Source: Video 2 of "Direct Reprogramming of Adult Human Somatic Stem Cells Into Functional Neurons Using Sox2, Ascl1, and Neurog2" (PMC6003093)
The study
The authors transfect human umbilical cord mesenchymal stem cells with plasmids for the transcription factors Sox2, Ascl1 or Neurog2, alone or in pairs, and test whether the cells take on neuronal features. The cells are cultured with newborn mouse hippocampal cells.

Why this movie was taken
It is part of the calcium imaging of transfected cells and mouse neurons in the same field, about 3 weeks after transfection (23 days in the figures). Cells are loaded with the calcium dye Oregon Green 488 BAPTA-1 (brighter when calcium rises), shown in greyscale. No stimulus is described; activity is spontaneous. The caption names both Sox2/Ascl1 and Sox2/Neurog2; the figure panels it cites suggest Sox2/Ascl1, but this is unsure. Transfected cells were identified by DsRed in a separate image, so nothing here marks which cells are human or mouse. Single panel, no scale bar or clock. The caption states 1200 frames at 10 ms exposure without interval; the file has 930.

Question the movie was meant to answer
Does fluorescence change over time in the cells of this field, in which cells, and how do any changes compare in timing between cells?

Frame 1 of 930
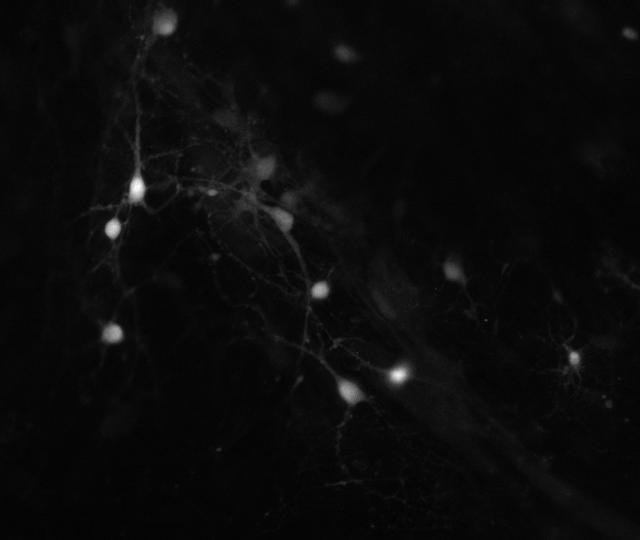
This co-culture is a small network in which newborn mouse hippocampal neurons, and probably glia, grow alongside human mesenchymal stem cells pushed toward a neuronal fate by a pair of transcription factors. When a neuron fires, voltage-gated channels (and NMDA receptors, where synapses are active) let calcium into the cell; Oregon Green BAPTA-1 binds it and brightens within milliseconds, then dims over hundreds of milliseconds to seconds as pumps and exchangers clear it. A glial or non-neuronal cell typically gives slower rises from internal stores. The recording therefore asks which cells show spontaneous transients, and whether they rise together, as synaptically coupled cells would.

At this moment about a dozen cells hold dye, so their membranes and esterases are probably intact. Several have neuronal architecture: one tapers into a long, thick, apical-like dendrite, others send branching processes that cross in a shared tangle where contacts could form. Rounder cells show few processes, and a small cell far from the tangle bears short radiating ones, perhaps a glial cell or small neuron. Shape cannot separate mouse from human here. The somata differ in brightness, but dye loading, cell thickness and focus also set that, so one frame gives a baseline and cannot show who is active.

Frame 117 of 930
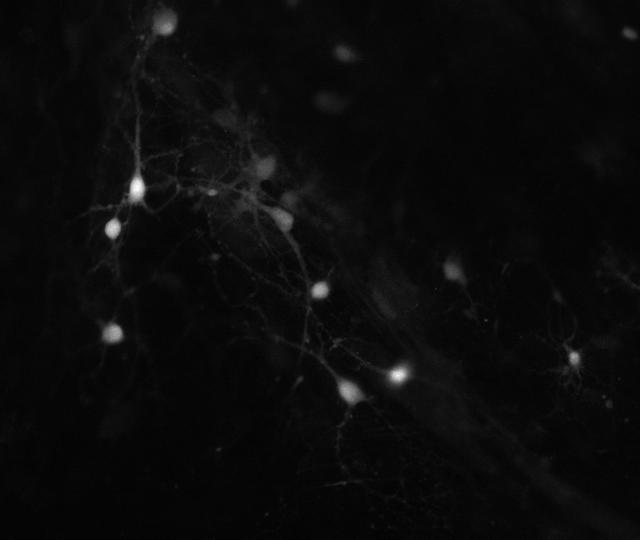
The network is quiet over this stretch: no cell body or process brightens beyond frame-to-frame flicker. The neuron with the long apical-like dendrite, its rounder neighbours, the cells in the tangle and the isolated small cell all hold their starting levels. Calcium therefore probably sits near rest, with pumps and exchangers balancing leak, and no strong burst has spread through the culture. The steadiness also suggests that the brightest somata owe their level to dye content, thickness or a sustained calcium level rather than to a transient caught at its peak.

Silence here does not mean the cells cannot fire. Cultured hippocampal neurons often have quiet gaps between spontaneous bursts, and this interval may last only a second or two if the stated exposure holds. A single action potential raises this dye's signal by only a few percent, which could be missed by eye, as could a brief event between the frames sampled.

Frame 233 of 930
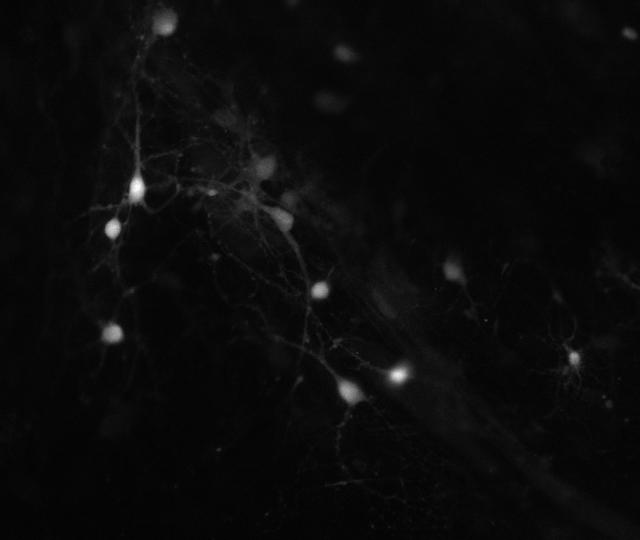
The cell bodies stay quiet, but calcium probably begins to rise at a few small sites late in this stretch. A swelling on the lower round cell's long branch brightens in small steps from about frame 203, by roughly a quarter at frame 233, and a bead on a fine process near the apical dendrite gains about a tenth. Each step holds until the next, as expected if brief calcium entries, perhaps single spikes in a thin axon or dendrite, add up faster than pumps and exchangers clear them. Local release from internal stores could do the same.

The apical-dendrite neuron, its round neighbours, the tangle cells, the lower neuron and the isolated small cell keep their somatic levels within about 1%, so no burst large enough to load a whole cell has occurred. The bright somata neither decay nor climb, which further weakens the idea that they were caught during a brief transient; a steady calcium load or simply more dye remains possible. The events are too few and too local to compare timing between cells.

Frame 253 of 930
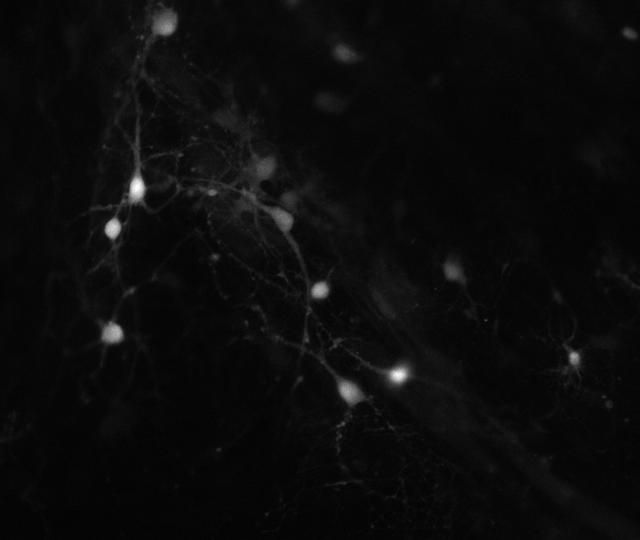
The network begins its first shared calcium rise, and cell bodies take part. The cell at the far end of the apical dendrite and an out-of-focus cell across from it brighten first, near frame 239, as do beads in the arbor beneath the two lower neurons. The bright neighbour of the lower neuron follows within a few frames, then the lower round cell and the tangle neuron near 243, and the round cell just below the apical-dendrite neuron near 249. By frame 253 the out-of-focus cell has gained about a quarter, the far-end cell about 15% and the lower round cell about 8%. Spikes opening voltage-gated calcium channels in these cells would explain this best.

The beaded fine processes, many probably axons with varicosities, gain more strongly than the tangle's thick dendrite, as thin compartments should for the same influx. The somata of the apical-dendrite neuron, the lower neuron and the isolated small cell stay flat, so neither the lamp nor compression made this rise. The staggered onsets fit activity passing from some cells to others, but a slow or small rise is also detected later, so the order suggests rather than proves a direction.

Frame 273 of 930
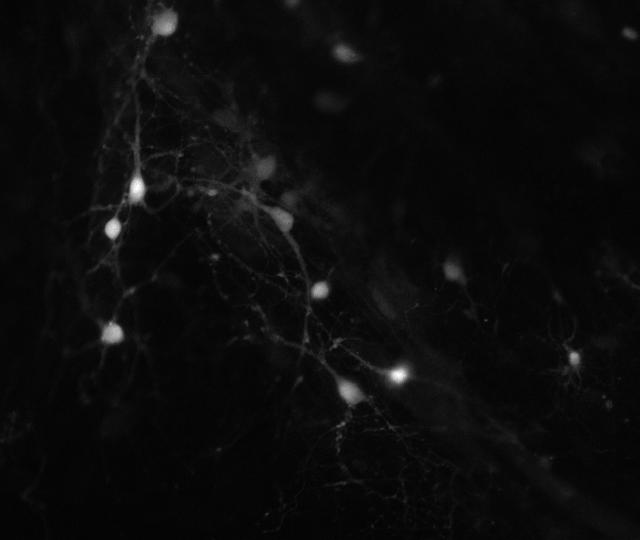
The first calcium event keeps growing in the cells that started it. The cell at the far end of the apical dendrite now stands about a third above rest and the out-of-focus cell across from it about two-thirds. The lower round cell has roughly doubled its gain to nearly 20%, and the tangle neuron, the round cell just below the apical-dendrite neuron and the lower neuron's bright neighbour have reached about 8 to 13%. Calcium entry therefore still outpaces pumps and exchangers. Such a gradual climb suggests repeated spikes, each adding calcium before the last is cleared, rather than one spike.

Beads on the fine processes beside the lower neuron's dendrite and in the arbor beneath it reach about 45% or more, consistent with spikes invading axons. The lower neuron's own soma stays at rest and its proximal dendrite gains little, so the active beads around it probably belong mostly to other cells. The apical-dendrite neuron's soma and the isolated small cell are also flat. Several neurons thus share an event that leaves others out, so this is partial recruitment and not activity of the whole culture.

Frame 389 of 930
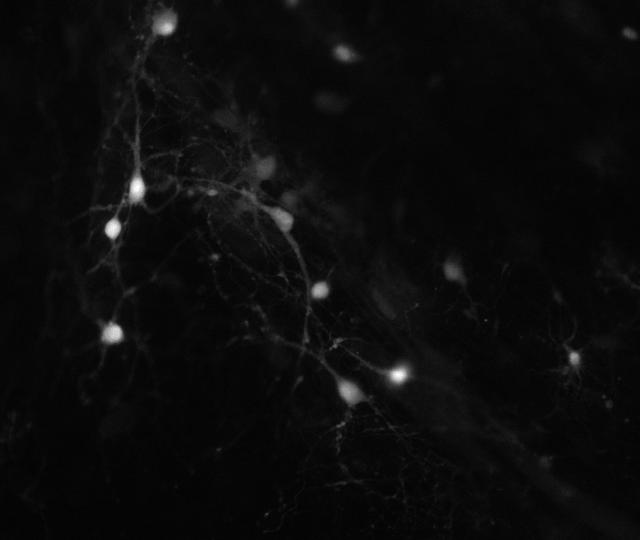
The first event peaks and starts to decay, so this is a full calcium rise with clearance under way. The cell at the far end of the apical dendrite peaks near frame 325 at almost 60% above rest and the out-of-focus cell near 323 at about double its resting level; both then fall. Beads beside and beneath the lower neuron peak earlier, near frames 300 to 310, and lose about a third of their gain by frame 389. Pumps and exchangers lower calcium fastest in thin processes, which have more membrane per volume.

The lower round cell, the round cell just below the apical-dendrite neuron and the tangle neuron behave differently: their somata climb more slowly to about 38, 18 and 24% and sit on a plateau at frame 389, while their processes already fade. Continued sparse spiking or slower clearance in a larger cell body could hold them up. The bright neighbour of the lower neuron peaks near frame 309 at about 15% and is falling. The lower neuron, the apical-dendrite neuron and the isolated small cell stay within about 1% of rest in their somata. Recruited cells therefore overlap in time but differ in how quickly they load and clear.

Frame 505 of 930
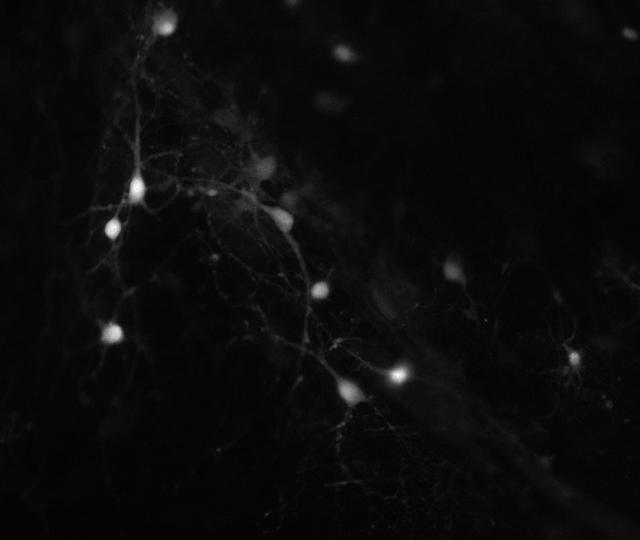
The recruited cells are clearing calcium after the first event. The cell at the far end of the apical dendrite falls from about 44 to 27% above rest, the out-of-focus cell across from it from about 82 to 56%, and the bright neighbour of the lower neuron from about 11 to 6%. Beads on fine processes beside the lower neuron's dendrite and in the arbor beneath it fall over the same frames. Pumps and exchangers now outpace entry. The smooth, decelerating fall is what clearance should give, and it is far too large for bleaching, since the isolated small cell and the lower neuron's soma lose almost nothing.

The lower round cell, the round cell just below the apical-dendrite neuron and the tangle neuron are slower: their somata top out near frames 415 to 420 and then lose only a few percent. Slower clearance, stronger buffering or occasional further spikes could hold calcium up there, and this movie does not separate them. The lower neuron and the apical-dendrite neuron have not taken part with their cell bodies.

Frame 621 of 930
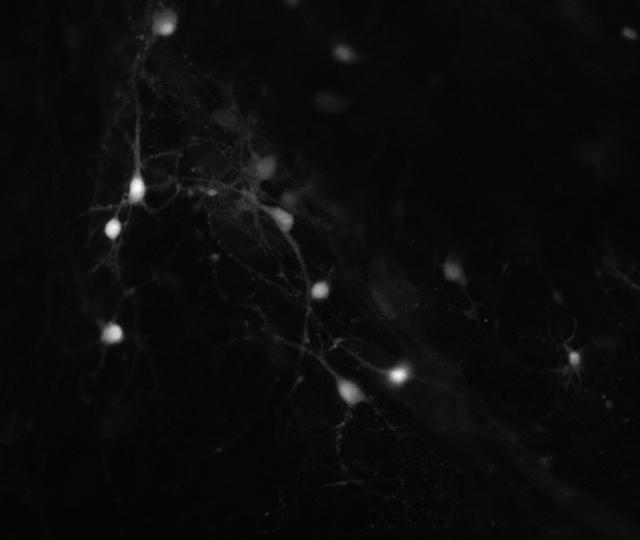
Clearance after the first event continues, slower as calcium nears rest. The cell at the far end of the apical dendrite falls from about 27 to 18% above its starting level, the out-of-focus cell across from it from about 56 to 34%, and the beads beside the lower neuron's dendrite from about 21 to 10%. Extrusion depends on the calcium that remains, so the fall flattens as it goes. The lower round cell also comes down, from about 34 to 29%, and the tangle neuron from about 23 to 20%, while the round cell below the apical-dendrite neuron barely falls.

Near frame 549 the lower round cell, the round cell above it and the tangle neuron gain 1 to 3% together, while the out-of-focus cell keeps falling. One or a few spikes shared by these three cells could do this, but a slight image shift could contribute, so I hold it lightly. The lower neuron, the apical-dendrite neuron and the isolated small cell stay near rest in their somata, which again rules out fading of the whole field as the cause of the decays.

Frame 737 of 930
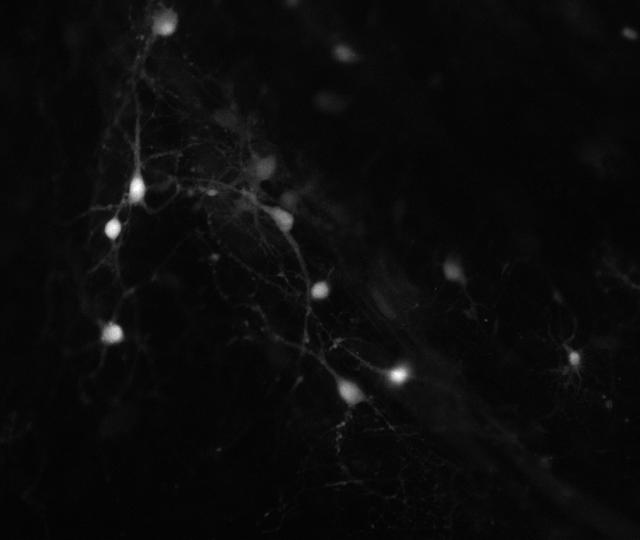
The first event finishes decaying, and a second one starts just before the end of this stretch. By about frame 730 the cell at the far end of the apical dendrite has fallen to about 14% above rest and the out-of-focus cell across from it to about 22%; the lower round cell, the round cell above it and the tangle neuron keep more of their load. Near frame 733 the first two jump again by roughly 5 and 8% in one step, and the bright neighbour of the lower neuron and the beads beside and beneath that neuron rise with them. The lower round cell and the tangle neuron gain only a percent or two.

These are the cells and beaded processes that led the first event, so the same group probably fires first again. A burst of spikes opening calcium channels would give this abrupt step. The somata of the lower neuron and the apical-dendrite neuron do not move yet, and the isolated small cell is flat, so restored image detail or a lamp change is an unlikely cause. Whether the group drives the silent neurons cannot be judged from the onset alone.

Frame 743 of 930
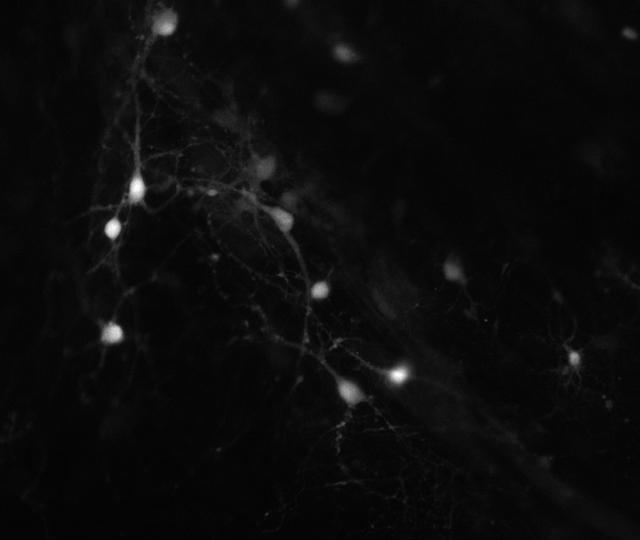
The second event builds in the group that started it. The cell at the far end of the apical dendrite climbs from about 23 to 28% above rest, the out-of-focus cell across from it from about 34 to 46%, and the bright neighbour of the lower neuron from about 9 to 12%. The beads beside the lower neuron's dendrite and in the arbor beneath it rise as well, and the lower round cell gains a few percent at frame 743. Repeated spikes would load axonal varicosities and somata together in this way; many of these beaded processes are probably axons, though nothing marks them.

The lower neuron's soma is still at rest. Its main dendrite gains only slightly at the end, which may be first synaptic input or an active fibre lying over it. The apical-dendrite neuron shows at most a percent or two in its soma. The isolated small cell stays flat, so this is a selective rise and not a compression refresh. So far, one group of cells is clearly ahead of the others.

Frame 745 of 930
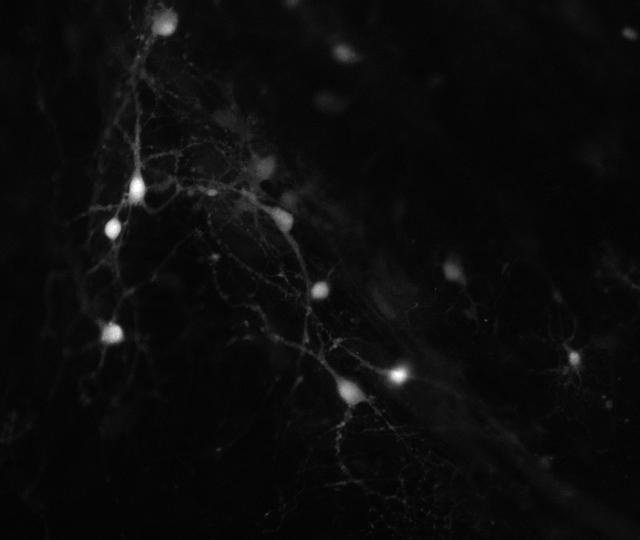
The burst now recruits the two large neurons that had stayed silent. The apical-dendrite neuron brightens along its main dendrite and basal branches, from about 18 and 8% above rest to 47 and 36%, and its soma starts to rise. The lower neuron's proximal dendrite goes from about 14 to 40%, and its soma leaves rest for the first time, by about 9%. Rapid gain along dendrites and soma together points to spikes: a somatic spike travelling back into the dendrites opens voltage-gated calcium channels along them, and synaptic input may add calcium through NMDA receptors.

The cell at the far end of the apical dendrite, the out-of-focus cell and the beaded fine processes had been climbing for about ten frames already, so these two neurons join after a group that was active. Synaptic drive from that group would explain the lag, but a shared input reaching them later, or a higher spike threshold, would too. The lower round cell and the round cell above it also step up by 3 to 4%. The isolated small cell does not. The two large neurons start within one sampled step of each other, so neither can be ranked ahead.

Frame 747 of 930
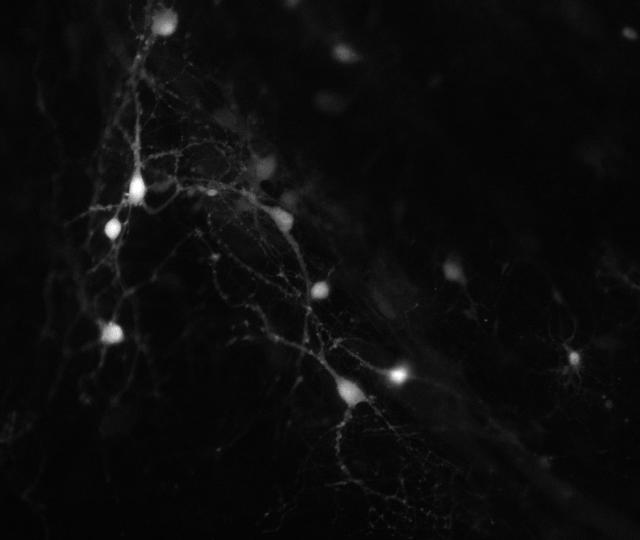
The burst reaches its steepest phase in the two large neurons. In one sampled step the apical-dendrite neuron's main dendrite goes from about 47 to 88% above rest and its basal branches from 36 to 95%, while the lower neuron's proximal dendrite doubles its gain to about 78%. Their somata rise too: the lower neuron to about 23%, and the apical-dendrite neuron by several percent before it nears the top of the display range, which hides the rest. Spikes invading dendrites, together with synaptic input, would open calcium channels along all of them, and thin dendrites fill faster than a cell body.

The lower round cell, the tangle neuron and the round cell just below the apical-dendrite neuron climb together by 3 to 5%, the out-of-focus cell gains a little, and the tangle neuron's round neighbour begins to rise for the first time. The isolated small cell stays flat, so a lamp change is excluded. The two large neurons rise in step within the sampling, after the group that began the event, which fits shared synaptic drive but does not prove it.

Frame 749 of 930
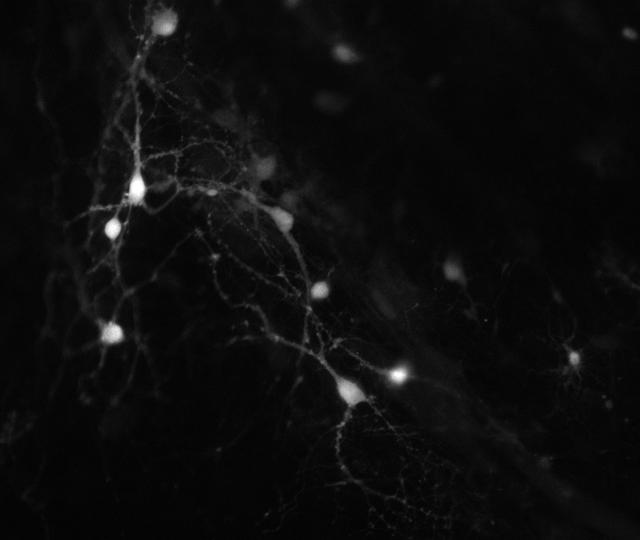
Calcium entry continues in the two large neurons, though the dendrites climb less steeply than one step ago. The apical-dendrite neuron's main dendrite goes from about 88 to 114% above rest and the lower neuron's proximal dendrite from 78 to 99%. Entry therefore still exceeds clearance, while the rate falls, as it would if firing slows or the dye in thin dendrites begins to fill with calcium.

The lower neuron's soma climbs steadily, from about 23 to 35%, lagging behind its own dendrite. In cultured hippocampal neurons depolarised in other work, calcium also rises faster in dendrites than in the soma (PMC9795003), and a large soma has less membrane per volume. The lower round cell gains about 6% more, and the tangle neuron, the cell at the far end of the apical dendrite and the out-of-focus cell also continue upward. Only the isolated small cell and some blurred cells stay flat. The apical-dendrite neuron's soma is partly at the top of the display range, so its true size of rise cannot be read.

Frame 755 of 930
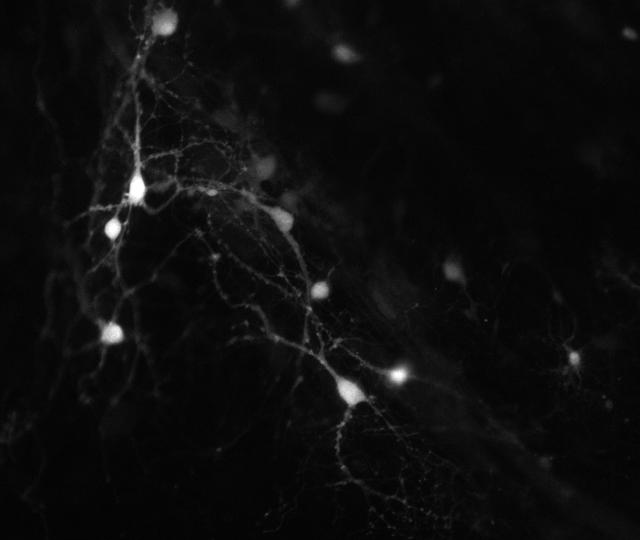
The burst spreads fully into the cell bodies while dendrites approach their peak. The lower neuron's soma climbs from about 35 to 61% above rest in these few frames. The lower round cell reaches about 57%, the cell at the far end of the apical dendrite about 49%, the tangle neuron about 37% and the round cell below the apical-dendrite neuron about a third. The main dendrites of the two large neurons gain more slowly, to roughly 125 to 140%, so entry there is nearly balanced by clearance or the dye is close to its limit.

Calcium rising in dendrites first and in somata over the following frames fits spikes and synaptic input, because a soma fills more slowly. The tangle neuron's round neighbour also gains, to about 10%, in step with the burst. The apical-dendrite neuron's soma brightens strongly at its edge, but about half of it now sits at the top of the display range. The isolated small cell stays within about 1%, so the event is confined to some cells. Nearly all of the responsive cells are now rising at once.

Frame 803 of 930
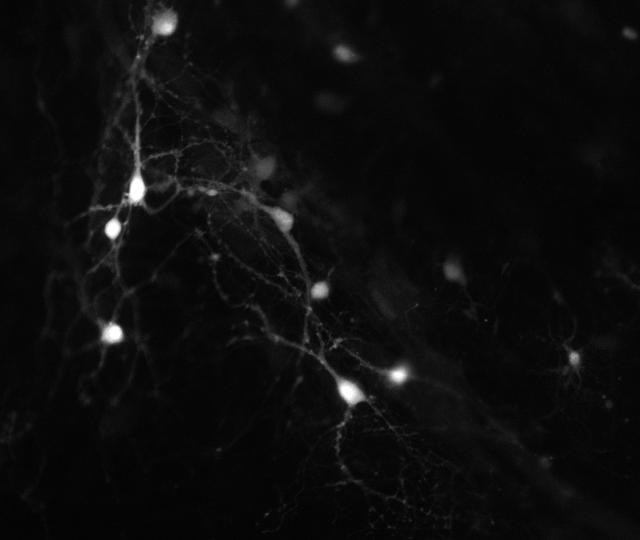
The second event peaks and clearance begins, at different times in different compartments. The thick dendrites of the apical-dendrite neuron and the lower neuron peak near frames 757 to 765 at about 130 to 145% above rest, then lose 15 to 20% of that gain. The lower neuron's soma peaks near frame 771 at about 90% and is just past it. The cell at the far end of the apical dendrite, the out-of-focus cell and the lower round cell peak only near frames 789 to 797, and the tangle neuron is still near its top, about half again above rest.

Thin processes fill and clear before a soma, whose small surface relative to volume slows both, so this order is what one burst followed by extrusion should give. Falling dendrites beside still-rising somata also rule out bleaching of the whole field. The centres of several somata, including the apical-dendrite neuron and the lower round cell, are at the top of the display range; the unclipped rim of the apical-dendrite neuron is already falling from near frame 760. The isolated small cell remains flat. Peak order reflects cell size and firing duration as well as drive, so it does not rank who leads.

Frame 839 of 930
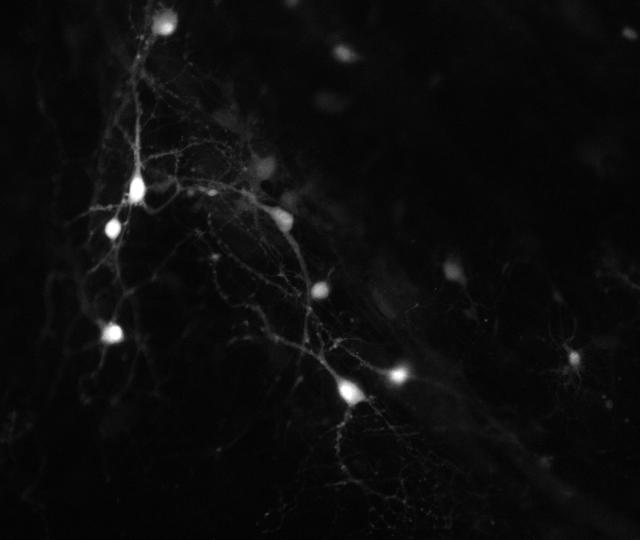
Clearance now dominates in most of the responding cells. The main dendrites of the apical-dendrite neuron and the lower neuron fall from about 123 and 103% above rest to about 99 and 87%, the lower neuron's soma from about 84 to 79%, and the cell at the far end of the apical dendrite from about 74 to 65%. The out-of-focus cell falls about 10%. The lower round cell also falls at its rim; its bright centre sits at the top of the display range and seems steadier than it is. Calcium pumps and the sodium-calcium exchanger, with uptake into stores and mitochondria, would do this once firing subsides.

The tangle neuron's soma stays near 49% while its dendrite fades, so its cell body clears more slowly or still receives some calcium entry. The apical-dendrite neuron's soma looks constant only because most of it is clipped: its unclipped rim drops from about 55 to 50%. Dendrites lose more of their gain than somata, as their higher surface-to-volume ratio predicts. The isolated small cell does not change, so bleaching contributes little. No new burst is visible.

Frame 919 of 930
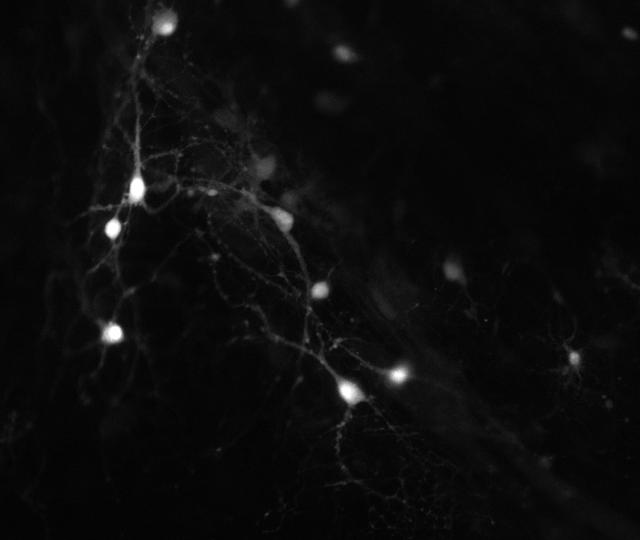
Decay from the second event goes on, and a small third event appears within it. The dendrites of the apical-dendrite neuron and the lower neuron fall further, to about 74 and 66% above rest, and the lower neuron's soma to about 72%, so pumps and exchangers keep removing calcium. The unclipped rim of the apical-dendrite neuron's soma falls as well.

From about frame 867 to 897 a swelling on the lower round cell's long branch brightens by about 40% and then holds, and a few beads near the apical dendrite rise with it. In the same stretch the cell at the far end of the apical dendrite, the out-of-focus cell across from it and the edge of the lower round cell gain 1 to 4% near frame 889 before falling again. The two large neurons go on falling. Members of the group that began the larger events therefore probably fire a few spikes, loading small varicosities strongly and somata weakly, without recruiting the large neurons. Local calcium release in the swelling could add to it. The isolated small cell stays flat. This is less certain than the large events, because the somatic gains are only a few percent.

